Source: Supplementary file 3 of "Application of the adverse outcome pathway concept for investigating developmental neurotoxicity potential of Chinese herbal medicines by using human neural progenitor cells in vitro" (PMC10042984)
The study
The authors grow human fetal cortical neural progenitor cells as floating neurospheres, plate them on poly-D-lysine/laminin without growth factors so that cells can migrate out of the sphere core, and test the effects of two herbal extracts, Lei Gong Teng (LGT) and Tian Ma.

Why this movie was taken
It is one of four time-lapse movies of single plated neurospheres, made to examine cell movement and attachment with and without LGT. The files are not labelled; the text names 0.01 and 0.1 mg/mL LGT, and which condition this file shows (untreated control or an LGT dose) is not stated. Single panel, grey-scale transmitted light, no fluorescent marker; the round dark body is the neurosphere. Widefield microscope, 10x air objective; the methods give one image every 5 min over 24 h. The file has 258 frames. No clock or scale bar is visible; plated spheres were about 0.3 mm across.

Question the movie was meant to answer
How do cells of a plated neurosphere move and attach to the surrounding matrix over about the first day?

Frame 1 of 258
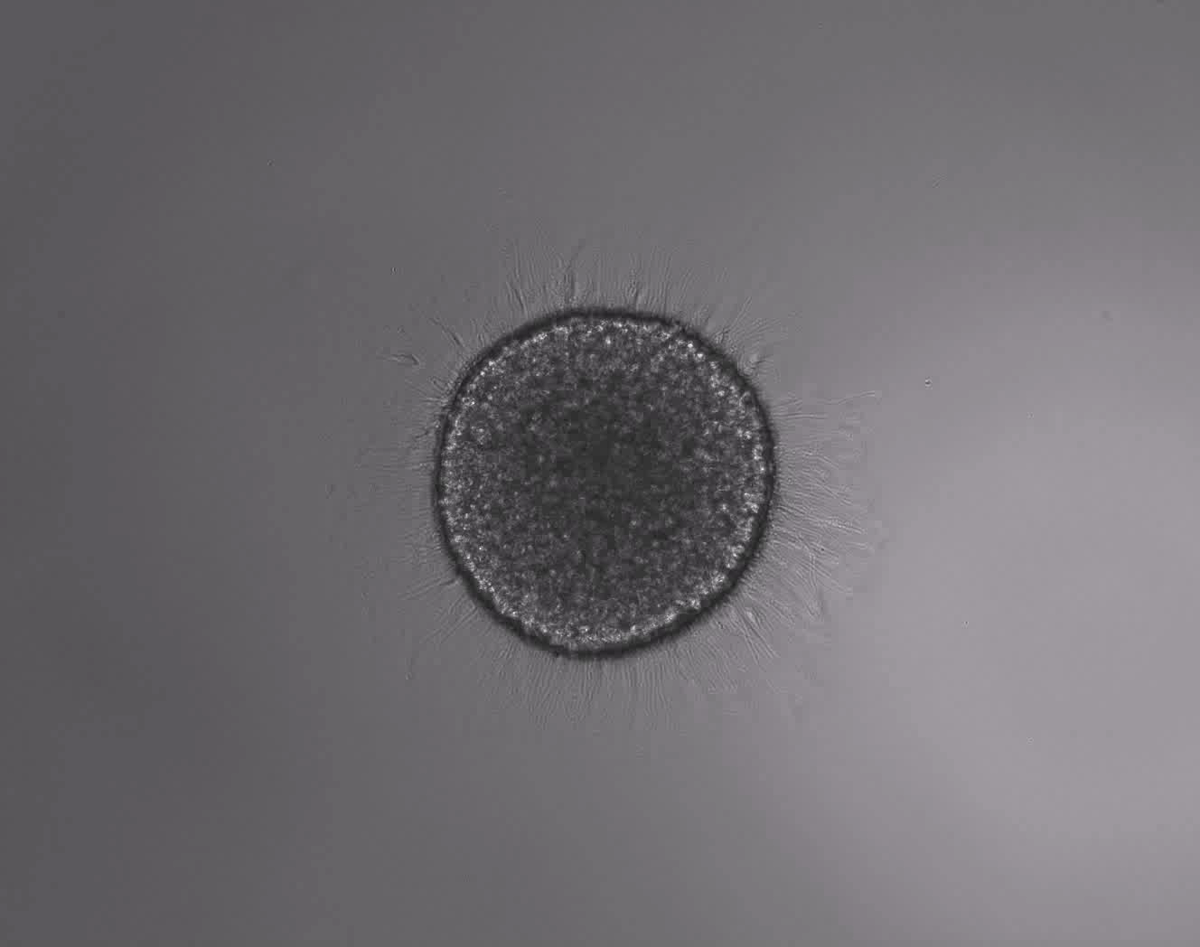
This neurosphere is a packed ball of human fetal cortical progenitors, held together by cell-cell adhesion and newly placed on poly-D-lysine/laminin without growth factors. In such cultures, cells at the base grip laminin, largely through integrins, and extend processes. Radial glia-like cells usually lead, and young neurons follow along them, a rough model of migration in the developing cortex. Outgrowth therefore depends on adhesion to the matrix, cytoskeletal traction and release from neighbours, and the experiment asks whether LGT disturbs these steps; this file's condition is not stated.

The sphere has already attached and begun to spread its first processes, so filming started after initial contact. Fine, roughly straight fibres radiate around its whole circumference, the longest reaching about a third of the sphere's diameter, or roughly 0.1 mm. They are probably leading processes of cells whose bodies still lie at or under the rim, because only a few small thickenings that could be cell bodies sit among them. The sphere itself remains round and sharply bounded, which suggests that cohesion still holds most cells inside. Its dark centre reflects thickness blocking light and is not evidence of cell death.

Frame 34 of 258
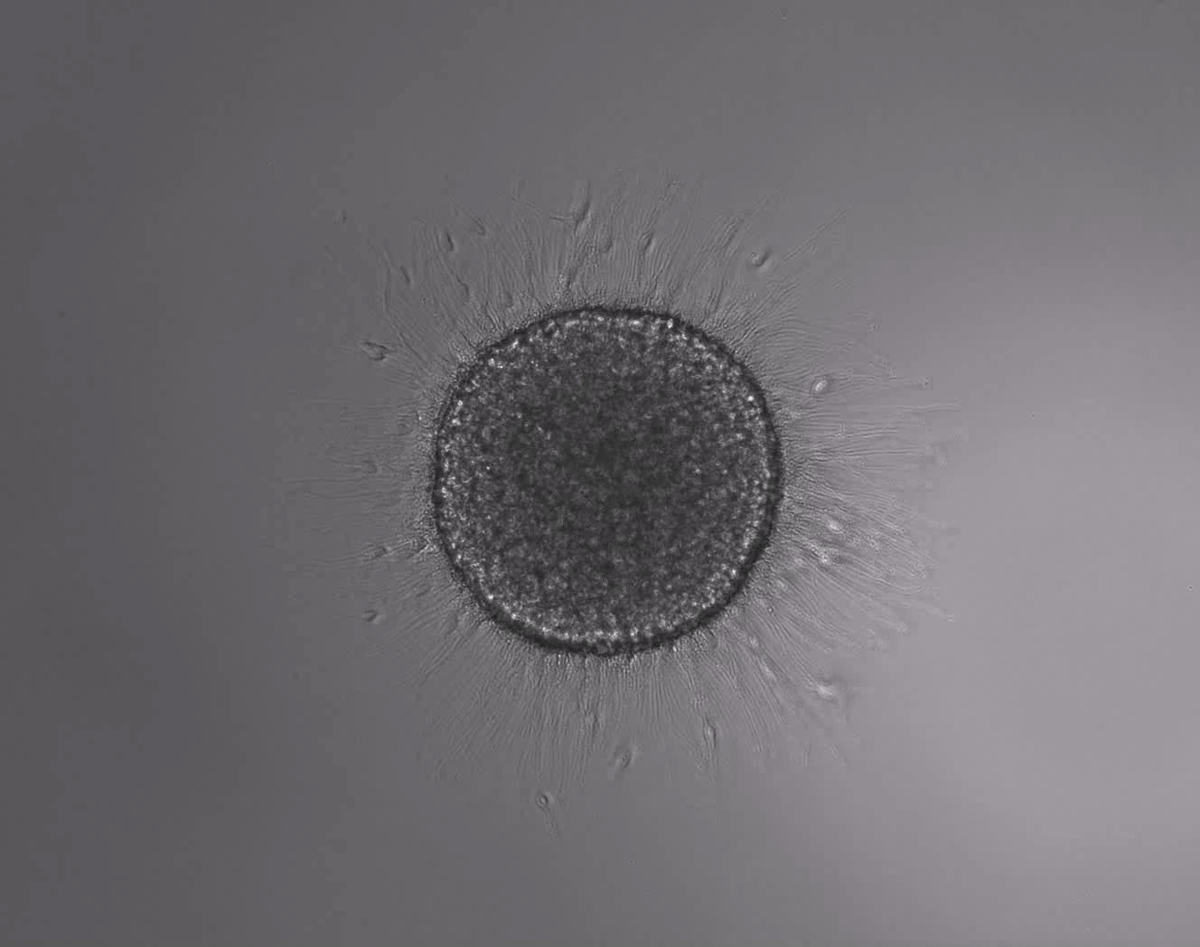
The progenitors have moved from extending processes to migrating: cell bodies now travel out along the radial fibres. This supports the earlier reading of the fibres as leading processes. Over roughly 2.75 h (at 5 min per frame), the fibre halo advanced about 50-60 µm all around, to about half a sphere diameter where it is longest. Spindle-shaped bodies became distinct in it within the first hour, mostly behind the fibre tips.

Some bodies below the sphere travelled about 50 µm in under 2 h, fastest at first and then slowing. Such movement probably combines integrin grip on laminin with actomyosin pulling the nucleus forward. At the upper left, an outlying cell made little net progress because it stopped and rounded up (about frame 22), looked two-lobed some 25 min later and spread again by frame 33. It probably divided, though a follower pressed against it makes the daughters hard to count.

Without markers these bodies cannot be identified, but in a similar human neurosphere assay the cells that had migrated by 24 h carried the radial glia markers nestin and GFAP and the proliferation marker Ki-67 (PMC8915868). The core keeps its size and round shape, so few cells have left, but its rim has become finely ragged, probably as more basal cells press out. Adhesion and traction clearly work here, though that does not identify the LGT condition.

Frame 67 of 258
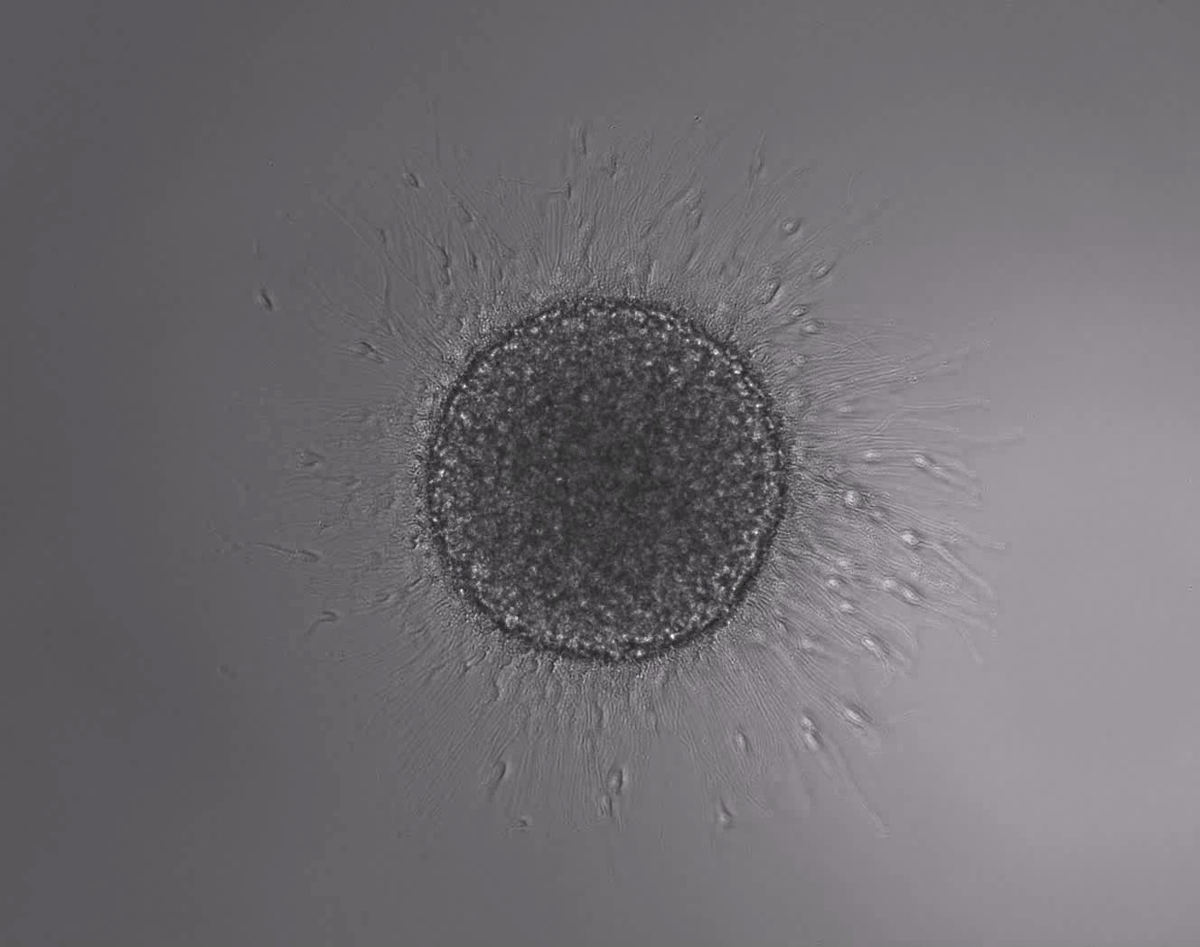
The progenitors now leave the sphere in greater numbers, and the bodies spread through the halo instead of lining its inner part. Toward the right, the handful of bodies has become a dozen or more, while the leading processes there lengthened by about 50 µm, nearly as fast as before; below the sphere, the tips gained only about half as much.

Movement differs between neighbours. One cell below the sphere covered about 50 µm in the first hour and a half, then almost stopped near the fibre ends, as if the nucleus had caught up with its leading process or run out of guiding fibres (a guess). At the upper left, where a cell had rounded up and probably divided, three bodies now separate: one pulled away from its nearly stationary neighbours and kept going, about 70 µm in under 2 h, past most of the fibres, so its own grip on the matrix is probably enough. If it is a daughter, it regained polarity and traction within about an hour and a half of dividing.

The core widened by about 3%, with a thinner dark edge and a denser cellular fringe, which suggests slight flattening as basal cells emerge while cohesion still holds most inside.

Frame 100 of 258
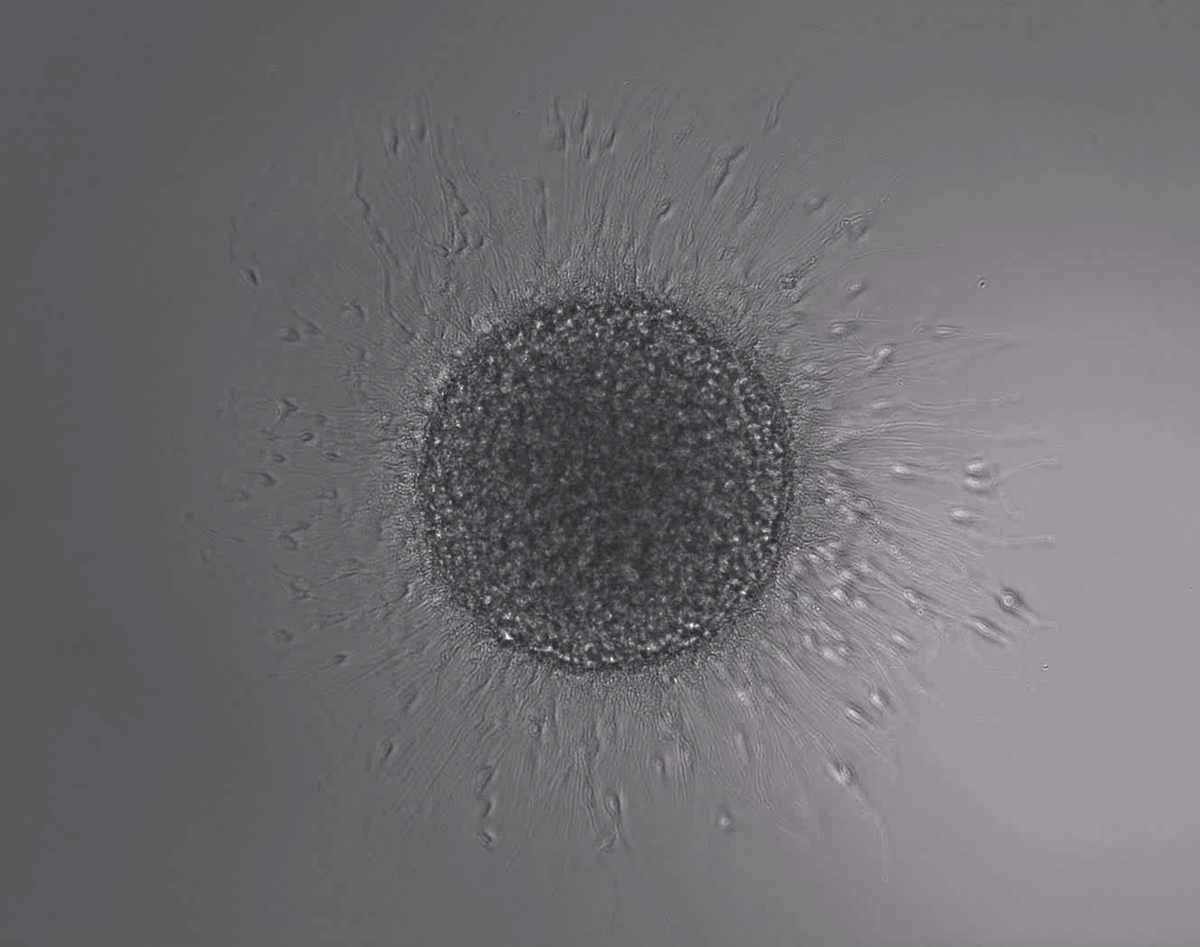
The progenitors' cell bodies are now catching up with their leading processes, and migration has become clear on the left too, where about a dozen bodies lie in a previously sparse halo. Above and to the right, many sit near the fibre ends, while the tips gained only about 25-35 µm in 2.75 h, slower than before on the right. Some bodies line up along shared tracks above and below the sphere, probably followers using earlier cells' processes as guides.

A progenitor at the left divides in the halo. It drew in to a sphere at about frame 79, stayed round and still for about 50 min, and split into two smaller round cells at frame 89. These flattened and moved apart within the next 45 min, while another cell migrated past. Rounding, cleavage and respreading in that order fit mitosis, so cells that have left the sphere can still cycle.

Individual movement is stop-and-go: one cell at the right covered about 80 µm in under 1.5 h, its body contracted behind a persistent leading process, then nearly halted, whereas the upper-left pioneer paused for over an hour before edging on about 20 µm. This suggests grip and traction are renewed in cycles.

The core widened by about 4% and its dark edge blurred into the fringe, which fits continued flattening and release of basal cells.

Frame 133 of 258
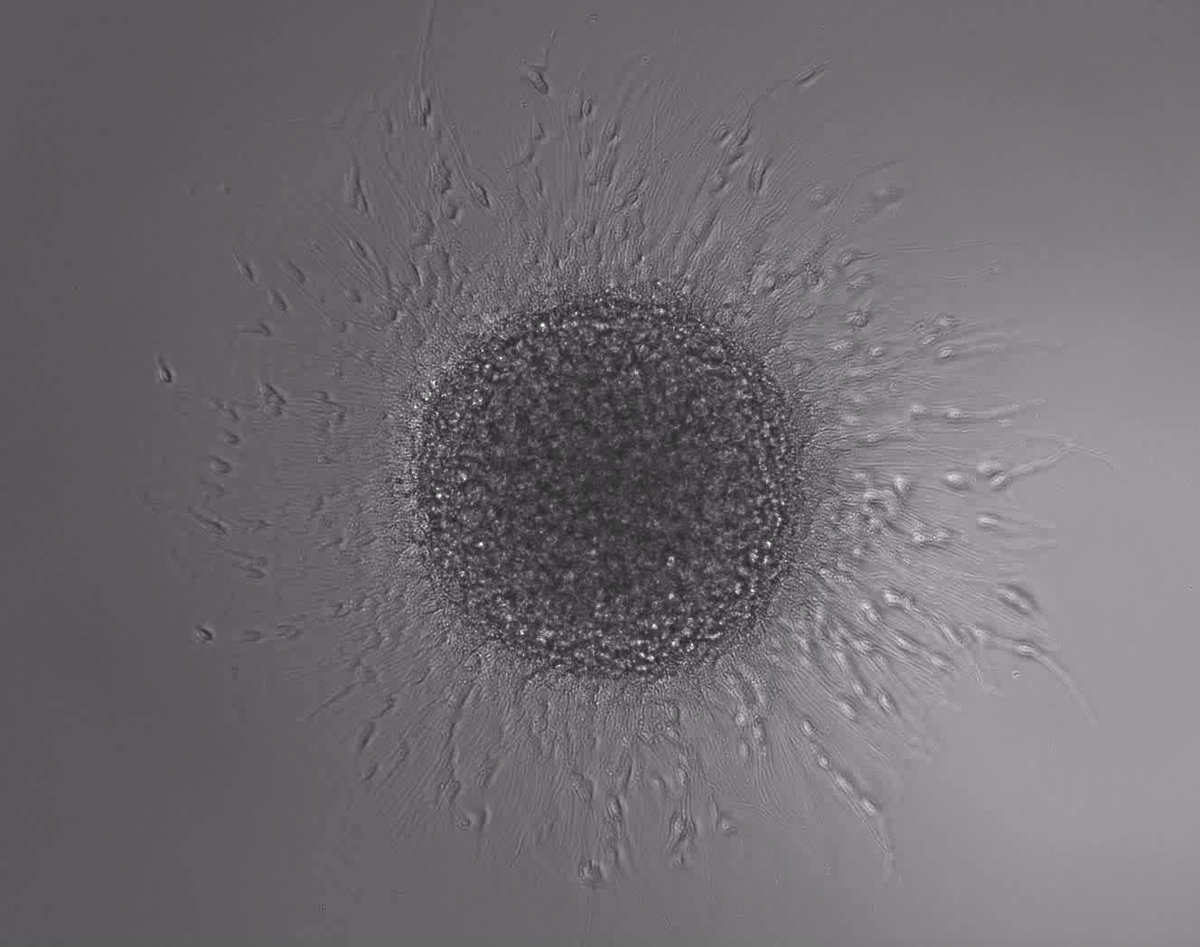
The progenitors keep migrating outward, and the left side, previously behind, now advances most evenly. Its leading bodies gained roughly 50-70 µm in 2.75 h. One cell probably covered about 75 µm in little over an hour, then slowed and drifted sideways, as if it had left the radial fibres and was gripping the matrix alone. The upper-left pioneer edged out and slid back for almost no net progress, so an early start does not ensure sustained speed.

At the right front, the cell that had run far out and halted now divides. It changed from a spindle to a sphere at about frame 113, kept its place for about 50 min, became two-lobed at frame 124, and its halves are now stretching out side by side. Migration thus stops for mitosis, and the cell can divide at the outer edge of the halo.

Elsewhere at the right, the outermost bodies barely moved, but one process reaches about 50 µm farther. A process from a neighbouring cell grew out to meet it about halfway along, making a Y that looks like a branch. Such contact could let processes bundle together, though that is a guess. Above, a process reaches the field edge, so the tip slowdown noted earlier was not general.

More elongated bodies fill the lower-right halo as followers join. The core widened by only about 2% and its granular fringe thickened, consistent with slowing flattening while basal cells move out and cohesion holds the bulk.

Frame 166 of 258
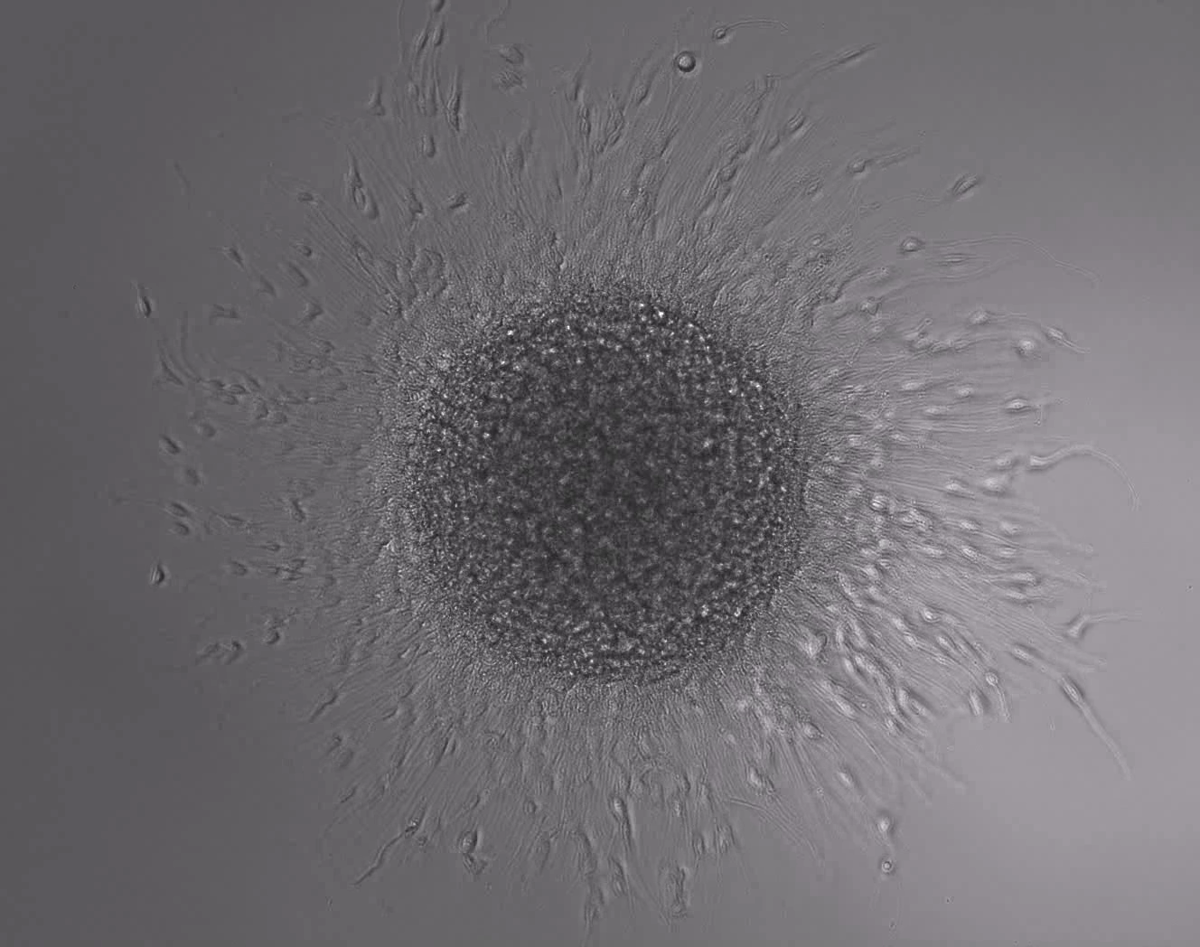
Progenitors in the halo now divide repeatedly as well as migrate. To the right, a rounded cell shot about 45 µm outward along its own process in about 20 min, stayed nearly still for close to an hour, became two-lobed at frame 154 and gave two slim daughters lying side by side. This jump before mitosis resembles the mitotic somal translocation by which human outer radial glia are recognised, also in dissociated culture (PMC7467727), though identifying the cell type here is a guess. Two cells below the sphere stayed round for about 45-70 min and then each split into a closely apposed pair, at frames 146 and 154. One above is round now after moving outward.

Migration continues. The two daughters of the earlier right-front division part, one moving ahead while the other lags. Two outer cells at the left each travelled about 60-70 µm, partly sideways around the sphere; one is the leader that had already left the radial fibres. The upper-left pioneer still hardly moves. At the right, bodies follow their long processes, one of which now curves, probably because no fibre track guides its tip.

The core hardly widened, but its rim blurred further and its fringe stayed dense, so cells probably keep emerging while flattening slows.

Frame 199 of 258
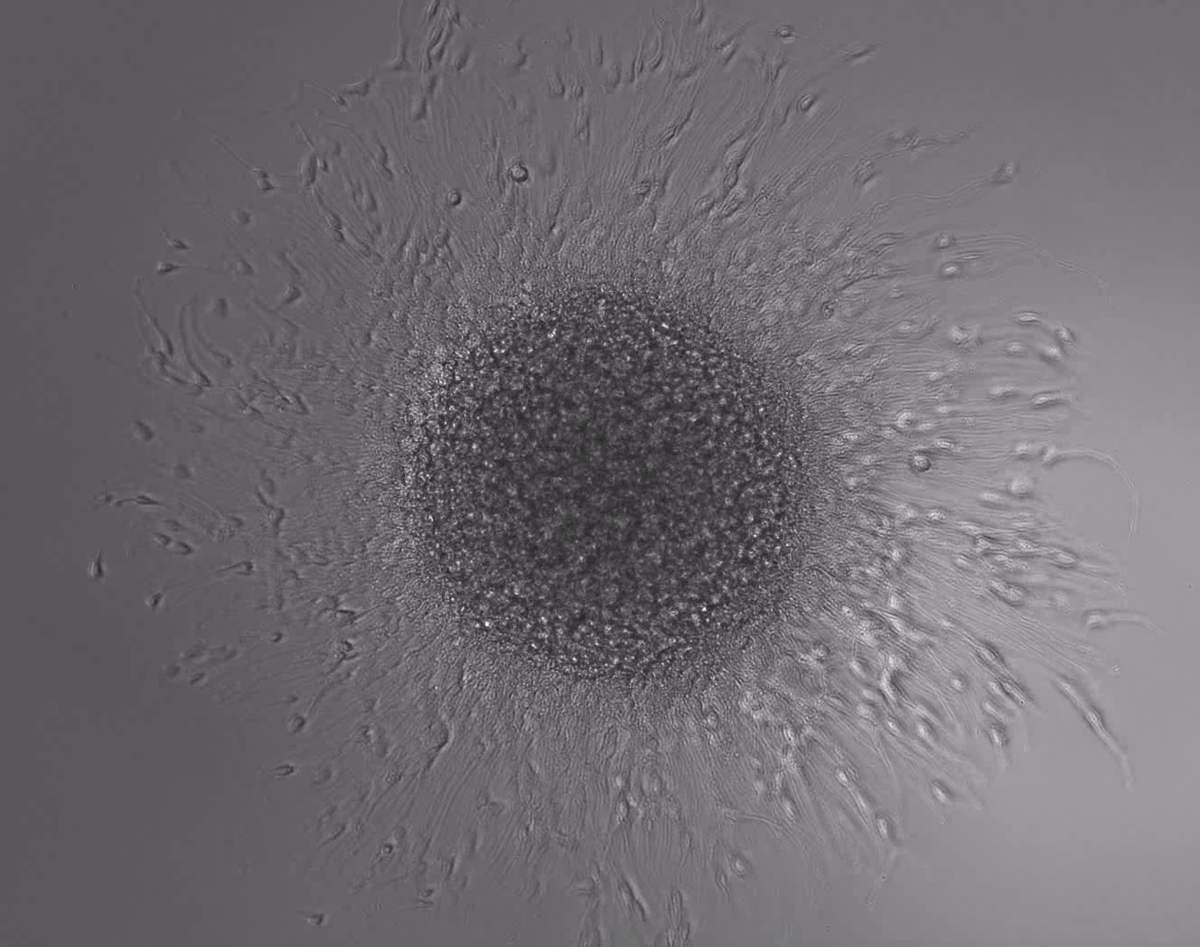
Rounding and division go on in the halo, while outward migration continues unevenly. The round cell noted above the sphere became two-lobed about 40 min later and then gave way to elongated bodies, which fits another division. Nearby, another stayed round for about 45 min and was then lost in a crowd, so its daughters cannot be traced. A third has stayed round for about an hour and a half, drifting some 25 µm back toward the sphere; it may be a slow mitosis or a cell losing grip.

Rounding alone does not prove division. Below and to the right, a small round body that had moved out along a process jumped some 30 µm and vanished within about 20 min, which suggests a cell or fragment that lost its hold and floated off.

At the left, one leading cell gained about 50 µm, mostly in the first hour and a half. Neighbours lie curved and sideways to the radial fibres, suggesting that contact with other cells or open laminin now steers them more than fibre guidance. Bodies also reach farther out at the lower left. At the right, most long tips gained little, so protrusion there has slowed.

The core did not measurably widen, which supports the view that flattening has nearly stopped while cohesion holds its bulk.

